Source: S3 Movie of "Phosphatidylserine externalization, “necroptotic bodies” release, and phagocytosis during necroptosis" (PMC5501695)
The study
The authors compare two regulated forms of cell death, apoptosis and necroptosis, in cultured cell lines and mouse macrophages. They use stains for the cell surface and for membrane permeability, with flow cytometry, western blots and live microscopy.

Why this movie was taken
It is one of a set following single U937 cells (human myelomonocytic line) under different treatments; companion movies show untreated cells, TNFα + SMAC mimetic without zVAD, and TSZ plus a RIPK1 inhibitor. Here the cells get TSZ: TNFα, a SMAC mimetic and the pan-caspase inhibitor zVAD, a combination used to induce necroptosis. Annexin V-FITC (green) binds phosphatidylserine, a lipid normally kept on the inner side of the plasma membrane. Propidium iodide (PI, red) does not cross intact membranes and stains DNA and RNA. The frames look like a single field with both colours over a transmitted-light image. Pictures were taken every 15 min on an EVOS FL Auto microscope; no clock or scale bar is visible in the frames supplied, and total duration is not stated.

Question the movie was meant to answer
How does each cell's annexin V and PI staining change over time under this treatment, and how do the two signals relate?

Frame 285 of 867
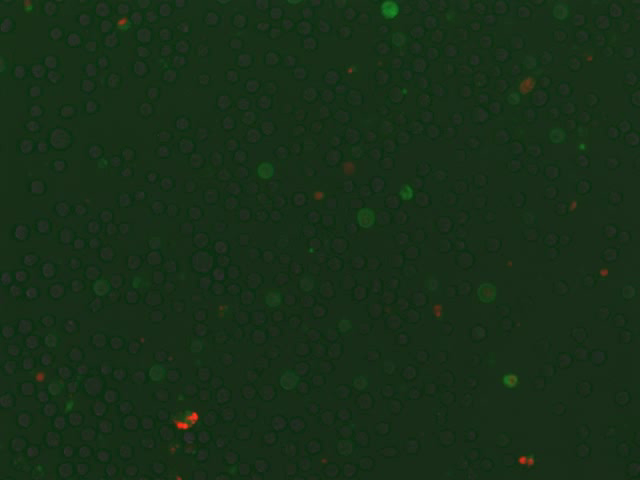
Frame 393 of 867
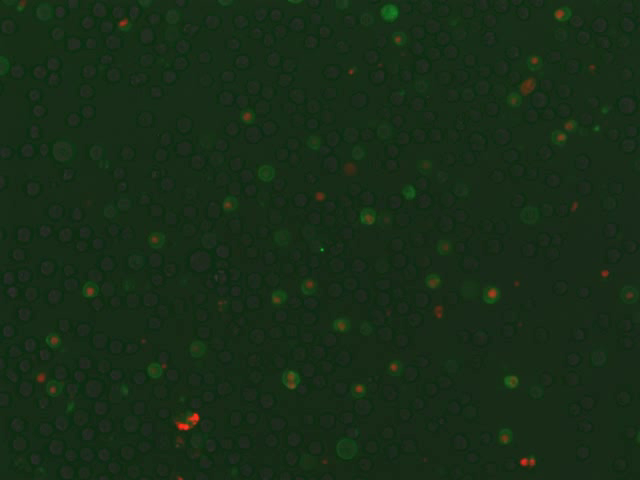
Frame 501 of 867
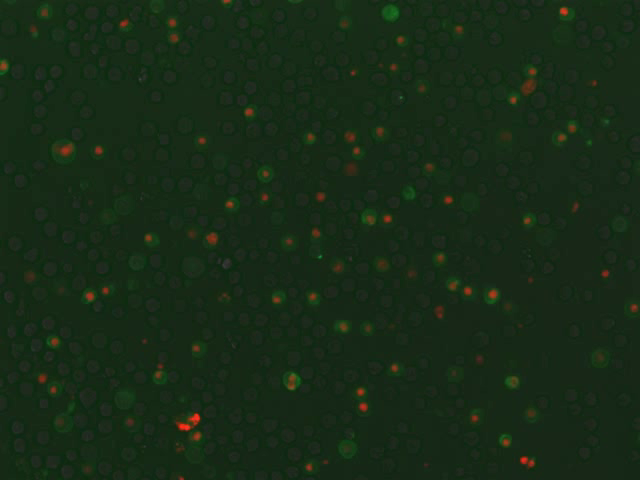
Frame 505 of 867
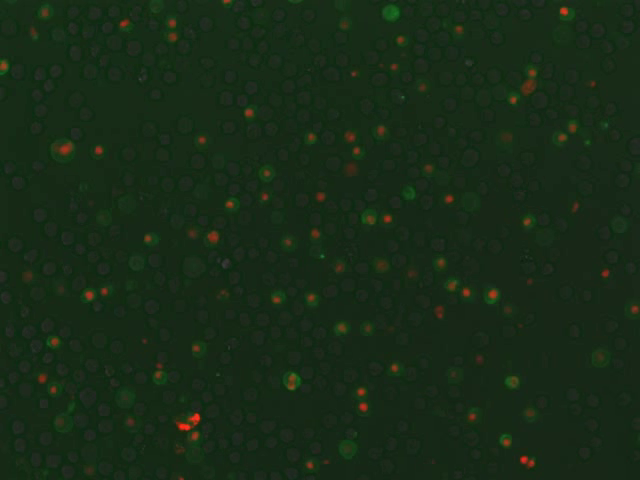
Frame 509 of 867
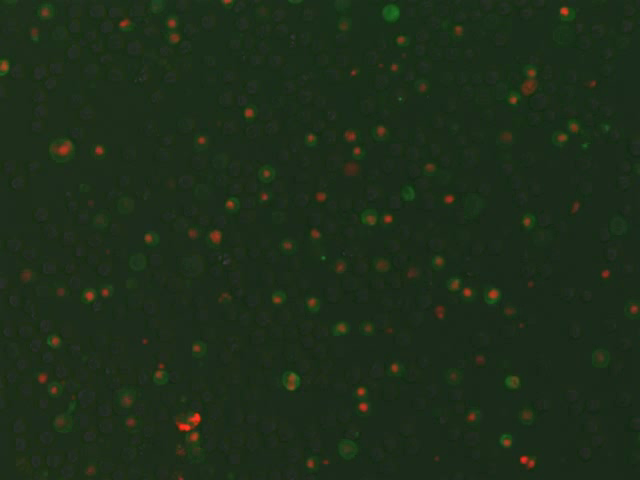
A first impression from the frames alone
Cell size, rather than time alone, may set how long the annexin V-only phase lasts. The cells seen holding annexin V without PI for longest are mostly larger than their neighbours, and a few very large cells still show annexin V first late in the movie, when ordinary-sized cells no longer do. The giant cell left of centre is faintly annexin V-positive for many hours before PI enters. This is hard to explain by probe depletion alone, though onset may precede depletion. Larger membrane area, more repair capacity, polyploidy or cell-cycle state could prolong the sublytic phase; swelling itself could also make these cells look large. ESCRT-III repair delaying MLKL-driven death is known from other work; a link to size is a guess.

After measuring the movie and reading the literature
Dying cells swell; starting size shows no effect
Most cells that stay annexin V-positive and dye-tight look large because they swell by about a third in diameter as they expose phosphatidylserine (48 of 53 enlarged); before that they were about the size of their neighbours, and starting size did not detectably predict how long the phase lasted.

The tests that would settle a role for cell size (DNA content before treatment, ESCRT-III knockdown, a second U937 necroptosis field) cannot be run on these movies. The one that can, regressing delay on starting size, came out null.

When U937 cells are pushed into necroptosis, some show phosphatidylserine on their surface long before propidium iodide enters. The first reader saw that these cells are large and asked whether large cells resist lysis longer. The appearance is real, but in most the enlargement accompanies dying.

I segmented cells from the transmitted image, linked them across 175 pictures, and read annexin V and PI in each. In 53 cells with annexin V well ahead of PI, median radius in the annexin-only phase was 6.61 px against 4.95 px for neighbours. The same cells, 10-20 pictures before onset, measured 4.95 px, like their neighbours. Within cells, 48 of 53 enlarged, by a median 30%; a measure free of green signal agreed in 82% of 45. Never-PI cells did not change (0.99, n=245). Late-onset cells swelled least (1.10). The ten longest holders had been ordinary in size.

Starting radius did not predict delay: rho -0.17 (n=61), -0.06 after matching onset, 0.04 with a relative threshold. Including cells never taking up PI changed nothing. An early strong negative relation disappeared once each cell's own green baseline was removed. The same measurement recovers the giant left of centre: huge at frame 61, multi-lobed with PI, annexin-only for about 37 pictures. Such giants are too few to test.

That only very large cells show annexin V first late is weak: seven examples, one giant, p=0.10. Falling annexin background and easier detection of larger discs could produce it.

Swelling above 1.2-fold occurred in 63% of 62 annexin-positive cells here and 0 of 10 untreated, but also in 20% with TNF plus SMAC mimetic and 20% with Nec-1s. It is enriched, not exclusive.

In passages read, the source paper reports annexin V before PI but no cell-size analysis; Fig 1F shows enlarged annexin-positive cells. Figs 2, 4-6 and S1-S7 were not opened. The nearest paper opened describes swelling near death in necroptosis. What remains new is modest: per-cell timing of swelling with phosphatidylserine exposure, in one movie. Its cause, perhaps sublytic ion and water entry, is untested. Absolute times are uncertain: 15-min intervals imply 44 h, whereas the figures span 4-4.5 h.

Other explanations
1. Pre-existing size prolongs the A5-only phase. For: the giant (214,261), 9.25 h; 3 cells with pre-radius above 6.3 px had median 4.75 h against 3.1 h. Against: rho about 0 or slightly negative, n=59-81; top ten ordinary-sized. About 0.05 as a general rule; n=61 would miss a correlation below roughly 0.3.
2. Probe depletion, bleaching or detection bias. For: falling green background; A5 seen before PI falls steeply with PI time (rho -0.65); later-onset detected cells slightly larger beforehand (rho 0.32). About 0.6 as a contributor to 'only large cells late'.
3. Late PI-first cells die differently, without swelling. For: ratio 0.94-1.03 before PI against 1.46 in early A5-first cells. Against: several faintly expand and lose contrast just before PI, which the size filter misses. Cannot tell; about 0.2.
4. More swelling means longer delay: rho 0.22, p=0.12, not shown.
5. Focus change or green signal mimicking swelling. Against: green-free measure agrees in 82% of 45 and the disc and rim enlarge together in the montage while neighbours do not. About 0.1.

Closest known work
Nearest opened: PMC7305196 (passages): HT29 necroptosis; annexin V sites and protrusions precede death, and protrusions fall in number 'as cells swelled near to time-of-death'. Same: annexin V, swelling, death. Differs: epithelial line, swelling described as late, no starting-size analysis in the passages read. Left as new: only the per-cell timing, swelling accompanying A5 many pictures before PI in U937, and the null on starting size.
PMC5501695 (opened, passages): same data, A5 before PI.
PMC6551822 (opened, passages): authors' commentary, PS exposure before permeabilisation.
PMC10657445 (search opening only): NINJ1 activated by cell swelling in regulated necrosis.
PMC7843594 (search opening only): necroptotic megakaryocytes swell and lose viability.
PMC9622947 (search opening only): review of ESCRT repair delaying cell death.
No paper linking starting size to A5-only duration surfaced in six title-and-abstract searches.

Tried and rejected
A first pass with a strict track filter and no per-cell green baseline gave a strong NEGATIVE size-delay correlation (rho -0.67, n=36). It weakened at stricter thresholds (-0.37, then -0.09) and after subtracting each cell's own baseline, so I read it as a detection artefact. Also tried: three absolute A5 thresholds and one relative, two track-jump limits, partial correlations on onset, PI time and plateau brightness, censored concordance, swelling-delay correlation. The idea that late PI-first cells do not swell was dropped as a claim after the montage in a check.

